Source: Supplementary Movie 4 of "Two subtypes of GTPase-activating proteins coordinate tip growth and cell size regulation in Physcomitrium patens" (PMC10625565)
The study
The authors tag, delete and overexpress proteins that switch off ROP GTPases (RopGAPs and the related PpREN) in protonemata, the filamentous moss tissue that extends by tip growth, and ask how these proteins contribute to cell polarity, growth and cell shape.

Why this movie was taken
It is part of the basic description of where PpRopGAP1 is found in living cells, here imaged at short time intervals. PpRopGAP1 is fused to the green fluorescent protein mNeonGreen (PpRopGAP1-mNG, green), so green reports that protein; there is no second marker. The supplement names the region filmed as the apical membrane; no mutation or drug treatment is stated for this movie. Single panel, spinning-disk confocal microscopy, one image every 0.5 s, 50 frames, clock printed from 0.0 to 24.5 s. Scale bar 5 µm.

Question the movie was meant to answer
How is the PpRopGAP1 signal distributed at the apical membrane, and does that distribution change, or stay the same, over seconds?

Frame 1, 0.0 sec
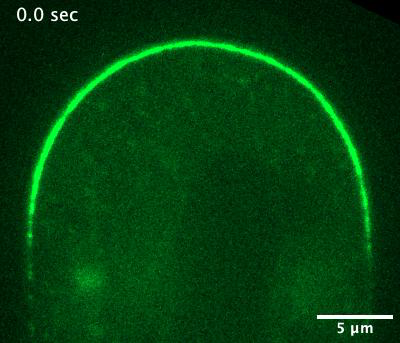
This is the growing end of a protonemal tip cell, which extends by adding membrane and wall almost entirely at its dome. Where it grows is set by ROP GTPases, which are active when bound to GTP at the plasma membrane. RopGEFs load them with GTP, and RopGAPs such as PpRopGAP1 speed GTP hydrolysis and switch them off, so a focused ROP domain depends on both activities. In some pollen tubes, a RopGAP concentrates on the flanks and is thought to restrain the sideways spread of active ROP; one question here is whether the moss protein leaves the apex free in the same way.

It does not at this moment: PpRopGAP1-mNG forms a continuous cap across the pole and both shoulders, perhaps slightly thinner at the very apex. The cap fades about 12 to 14 µm behind the tip, breaking into small patches on one flank, so the protein is polarised rather than spread over the whole cell surface. The cytoplasm is only weakly labelled, which suggests a smaller soluble pool, and the diffuse subapical spot could be an organelle or autofluorescence. One frame cannot show whether molecules in this cap are fixed or constantly exchanging, and the reporter marks the regulator, not ROP activity.

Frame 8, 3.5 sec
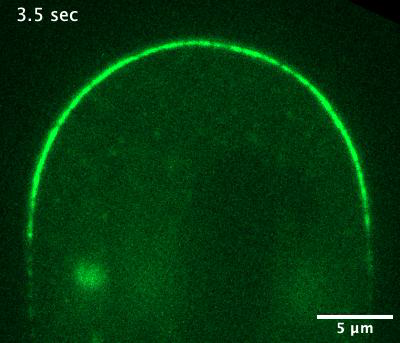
The tip cell keeps its PpRopGAP1 cap in place while the protein within it moves sideways along the membrane. The cap still spans the pole and both shoulders and fades at about the same distance down the flanks, but thin spots and narrow gaps open in it, first just beside the pole and later also on one shoulder. The gaps do not simply blink on and off: one beside the pole shifts about 0.6 µm away from it between 1.0 and 3.5 s, while a second thin stretch, first nearly 3 µm from the pole on the same side, shifts toward it by about 0.9 µm. A thin site that is displaced in small steps is best explained by neighbouring protein sliding or diffusing laterally in the plane of the membrane. Exchange with the cytosolic pool may also act, and secretory vesicles inserting unlabelled membrane could open gaps; these images do not exclude either. The polarity domain is therefore stable on a scale of micrometres but mobile locally.

The overall dimming of membrane and cytoplasm looks like bleaching rather than protein leaving, and less display saturation makes the patches easier to see. The subapical spot brightens meanwhile, so it is probably an organelle shifting into focus. The dome does not advance measurably, as expected, since moss tips grow only micrometres per hour.

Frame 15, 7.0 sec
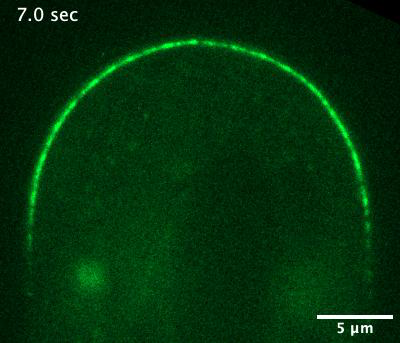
The tip cell keeps PpRopGAP1 over the same apical domain while lateral movement keeps reworking the pattern within it. The two thin sites that were approaching each other beside the pole meet about 1.6 µm from it at 4.5 to 5.0 s and are then hard to tell apart. The notch on the shoulder lies about half a micrometre closer to the pole at 4.5 s than at 3.5 s and has largely filled by 5.0 s; a narrow gap is visible close to that site from 5.5 to 6.5 s and has mostly filled by 7.0 s, when a sharper break lies beside the pole. Nothing shows that the shoulder gap is one recurring site. Gaps of a few tenths of a micrometre that shift and fill within about a second fit slow lateral diffusion of membrane-bound protein, with cytosolic exchange as a possible contributor. Either would let the regulator cover the growth domain without fixed holes, though ROP activity is not visible here.

The cap dims along its whole length, still most likely by bleaching, so the fainter flank patches do not show that the domain is shrinking. The subapical spot, brightest near 4 s, now fades, as an organelle drifting through focus would.

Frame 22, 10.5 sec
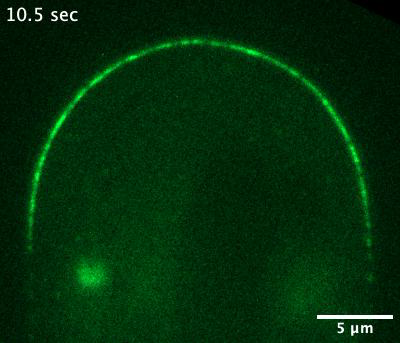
The tip cell still holds PpRopGAP1 at the whole dome, and this interval suggests that its patches and gaps have mixed lifetimes. The break beside the pole at 7.0 s has largely filled by 7.5 s, yet the same short stretch is thin again from 8.0 to 9.0 s, so the pole can lose cover repeatedly without staying bare. A bright patch on that side of the pole is visible from 8.0 s and can be followed to 10.5 s, shifting about half a micrometre away from the pole as it goes. A broader patch on the other shoulder stays near its site from about 8.5 to 10.5 s. Some clusters therefore seem to last two seconds or more and can move while they last, so the pattern is not remade every half-second. Protein held together in a small membrane cluster that drifts laterally would do this; continued recruitment at a site could help keep the stationary one.

A faint cytoplasmic speck barely moves from 7.0 to 8.0 s. It could be a vesicle or another organelle, but nothing shows it delivering PpRopGAP1 to the membrane.

The subapical spot brightens again while the cap dims, again as expected of an organelle shifting through focus. The cap still ends about 13 to 14 µm behind the tip.

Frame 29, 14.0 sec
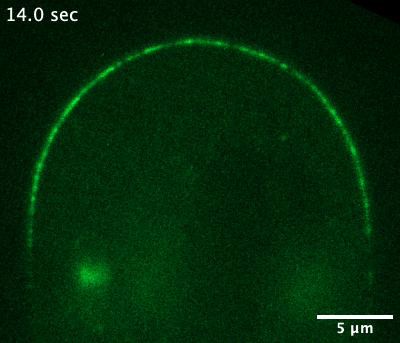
The tip cell now shows PpRopGAP1 moving along its membrane most plainly: a compact patch on one side of the pole appears about 1.6 µm from it at 12.0 s, brightens, and slides toward it to within about 0.6 µm by 14.0 s, close to 0.5 µm per second. A bright peak that advances a little in each frame while the dome itself barely shifts is best read as lateral movement of membrane-bound protein, not as independent recruitment at a row of sites. What moves it is not visible; diffusion of a cluster, or attachment to something moving beneath the membrane, are both possible.

Other parts of the cap rearrange too. The long-lived patch on the opposite side of the pole, in place since 8.0 s, remains compact until 12.0 s, splits into two peaks at 12.5 s and is longer and less distinct by 13.0 s, so it lasts about 4 s. Beside it, nearer the pole, a gap opens at about 12.0 to 13.0 s and is still there at 14.0 s, an unusually long time for a gap. On the first side, a narrow break at 11.5 s has mostly filled by 12.0 s, and new gaps at 13.5 s persist, somewhat altered, at 14.0 s. The general fading still fits bleaching.

A cytoplasmic speck 3 to 4 µm inside the membrane is visible at nearly the same place from 11.5 to 14.0 s, briefly with a neighbour. It behaves like a tethered or confined compartment rather than a vesicle travelling to the apex.

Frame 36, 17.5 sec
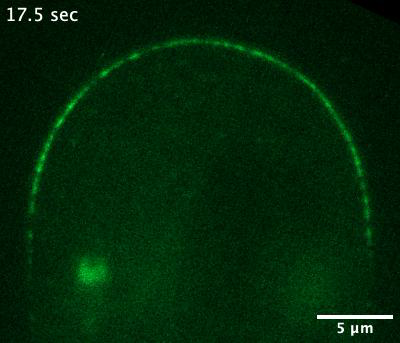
The tip cell keeps PpRopGAP1 across the pole and both shoulders while single sites gain and lose protein at very different speeds. The gap about 2 µm from the pole that was already present at 14.0 s is deepest at 14.5 s, stays clearly thin through 16.0 s and has filled only by about 17.0 s, so a thin stretch near the pole can last 3 s or more. The patch that had been sliding toward the pole from the other side comes within about 0.3 µm of it at 14.5 s and then loses its separate peak in a broader stretch of signal, as lateral spreading or merging would produce.

In contrast, a patch low on that other flank can be seen near the same site from 14.0 to 17.5 s, though indistinct at 16.5 s. This fits local retention or repeated recruitment, so membrane movement is not equally free everywhere in the domain. The shoulder above it is fairly even at 17.0 s, yet at 17.5 s it carries two short patches a little over 2 µm apart, with thinner signal around them. Recruitment from the cytosol or local clustering could do this within half a second; being in one frame only, they may not last.

The confined cytoplasmic speck fades from view by 16.0 s without visibly reaching the membrane. The cap's ragged lower ends shift without clear net retreat, given the continued bleaching.

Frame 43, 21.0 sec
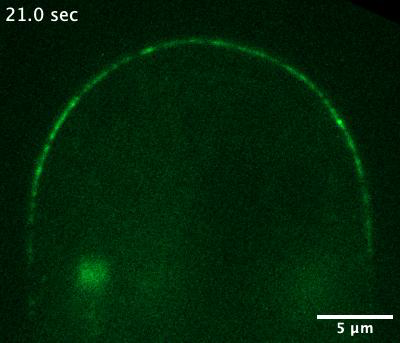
The tip cell gathers PpRopGAP1 into a compact new patch on one shoulder while the cap as a whole stays in place. An elongated bright stretch there at 20.0 to 20.5 s becomes a smaller, brighter spot by 21.0 s, with its peak a few tenths of a micrometre farther from the pole than at the start of that stretch. Because the rest of the cap keeps dimming, this is probably a real local concentration of protein, by lateral clustering or cytosolic recruitment; one frame cannot show whether it lasts.

The two patches first seen at 17.5 s on the other shoulder both outlast that single frame, staying near their sites until about 19.0 s, the one nearer the pole being the brighter. At 19.5 s that patch is more spread out and a second, separate patch is visible about 1.5 µm closer to the pole; the second one stays in place to 21.0 s and becomes the brightest on that shoulder. Since both are visible together, the later patch is not simply the first one shifted whole. It could have split from it or have been recruited anew.

A sharp break about half a micrometre from the pole at 18.0 s is partly refilled by 18.5 s but deepens again at 20.0 to 20.5 s, so the membrane beside the pole is only intermittently covered. The domain's flank limits show no clear net retreat.

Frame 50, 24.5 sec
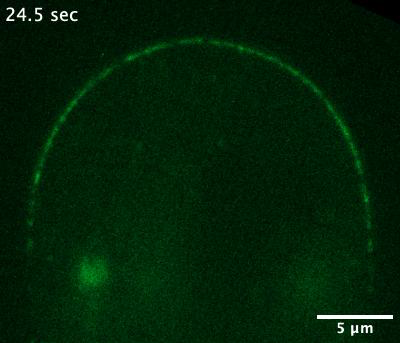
The tip cell ends the movie with PpRopGAP1 still spanning the pole and both shoulders, reaching about as far down the flanks as at the start, while patches slide within it. The compact patch of 21.0 s does not vanish: it broadens at 21.5 s and its peak then moves steadily down the shoulder, away from the pole, covering about 0.9 µm by 23.0 to 24.0 s, roughly 0.3 to 0.4 µm per second, before becoming indistinct at 24.5 s. This is again lateral movement of membrane-bound protein, here in the direction opposite to the patch that slid toward the pole at 12 to 14 s, so there is no single direction of travel across the cap.

On the opposite shoulder, a patch remains near one site from 21.0 to 23.5 s and is indistinct by 24.5 s. Nearer the pole, the bright patch there lengthens by 23.0 s, and by 24.5 s its peak lies a little over 1 µm farther from the pole. Lateral spread, or loss at one end and recruitment at the other, could explain this.

A deep break beside the pole is present at 24.0 and 24.5 s, at about the site that was thin at 18.0 and 20.5 s. The pole is thus often thinly covered, and its average signal is now only about half to two thirds of that on the shoulders, but it is never free of PpRopGAP1 for long. Over these 24 s the cell maintains a steady domain built from mobile regulator; bleaching prevents me from measuring whether its total amount changes.

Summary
The protonemal tip cell confines growth to its dome using ROP GTPases, which RopGEFs activate and RopGAPs switch off. PpRopGAP1 covers the pole and both shoulders from 0.0 to 24.5 s and fades about 12 to 14 µm behind the pole, with ragged, fluctuating lower ends. Within this steady domain the protein moves laterally along the membrane. Two gaps beside the pole approach each other and meet by about 5 s; a compact patch slides toward the pole at about 0.5 µm per second from 12.0 to 14.5 s; another slides down a shoulder, away from the pole, at 0.3 to 0.4 µm per second from 21.0 to about 23 s. The dome shifts less than 0.2 µm in the whole movie, far too little to produce these displacements. Other patches stay put, one low on a flank from 14.0 to 17.5 s, and gaps last from half a second to more than 3 s. Exchange with the weakly labelled cytosolic pool may add to the turnover. The cap dims throughout, most likely by bleaching. A mobile inhibitor could probably keep ROP activity focused yet adjustable, but this movie does not show ROP activity.

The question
The movie answers the question well for distribution, and partly for mechanism. PpRopGAP1 forms a polarised cap that includes the pole, with no lasting apical exclusion zone, and its overall extent changes little. Its fine distribution changes over seconds by lateral movement: individual bright and thin sites travel along the membrane, and across the whole cap the pattern spreads sideways over 0.5 to 2 s, as expected of moving patches but not of fixed sites that only gain and lose protein. In the later frames, where the display is no longer saturated, the signal near the pole is roughly half to two thirds of that on the shoulders, so the cap is thinner at the very apex. Saturation hides patchiness at 0.0 s, and falling signal may exaggerate it later. The movie cannot tell free diffusion of clusters from transport, measure cytosolic exchange or show whether total membrane protein stays constant.

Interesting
First, patch behaviour is mixed: some slide about 1 µm within 2 to 3 s, in either direction relative to the pole, while others stay in place for several seconds. Membrane clusters that are sometimes tethered could explain this. I am fairly sure of the movement, less so of the tethering. Single-molecule tracking and FRAP, alongside a uniform membrane marker and with actin or microtubules disrupted, could test it.

Second, the subapical body brightens and fades more than once while the cap dims steadily, as an organelle moving through focus would. Tip cells with the same fusion in Supplementary Movies 1 and 2 carry bright subapical bodies in this channel that look like chloroplasts, so I favour a chloroplast, with moderate confidence. Untagged cells and z-stacks would settle it.

Third, the pole lies roughly 0.2 µm farther forward at 24.5 s than at 0.0 s. Sustained, this would be nearly 30 µm per hour, whereas the tip cell in Supplementary Movie 2 advances only about 10 µm per hour; most of the shift also falls in the first 14 s, so drift or settling probably dominates. Whether the cap moves forward with growth cannot be read from this movie, though in Supplementary Movie 2 it stays at the dome for three hours of growth.

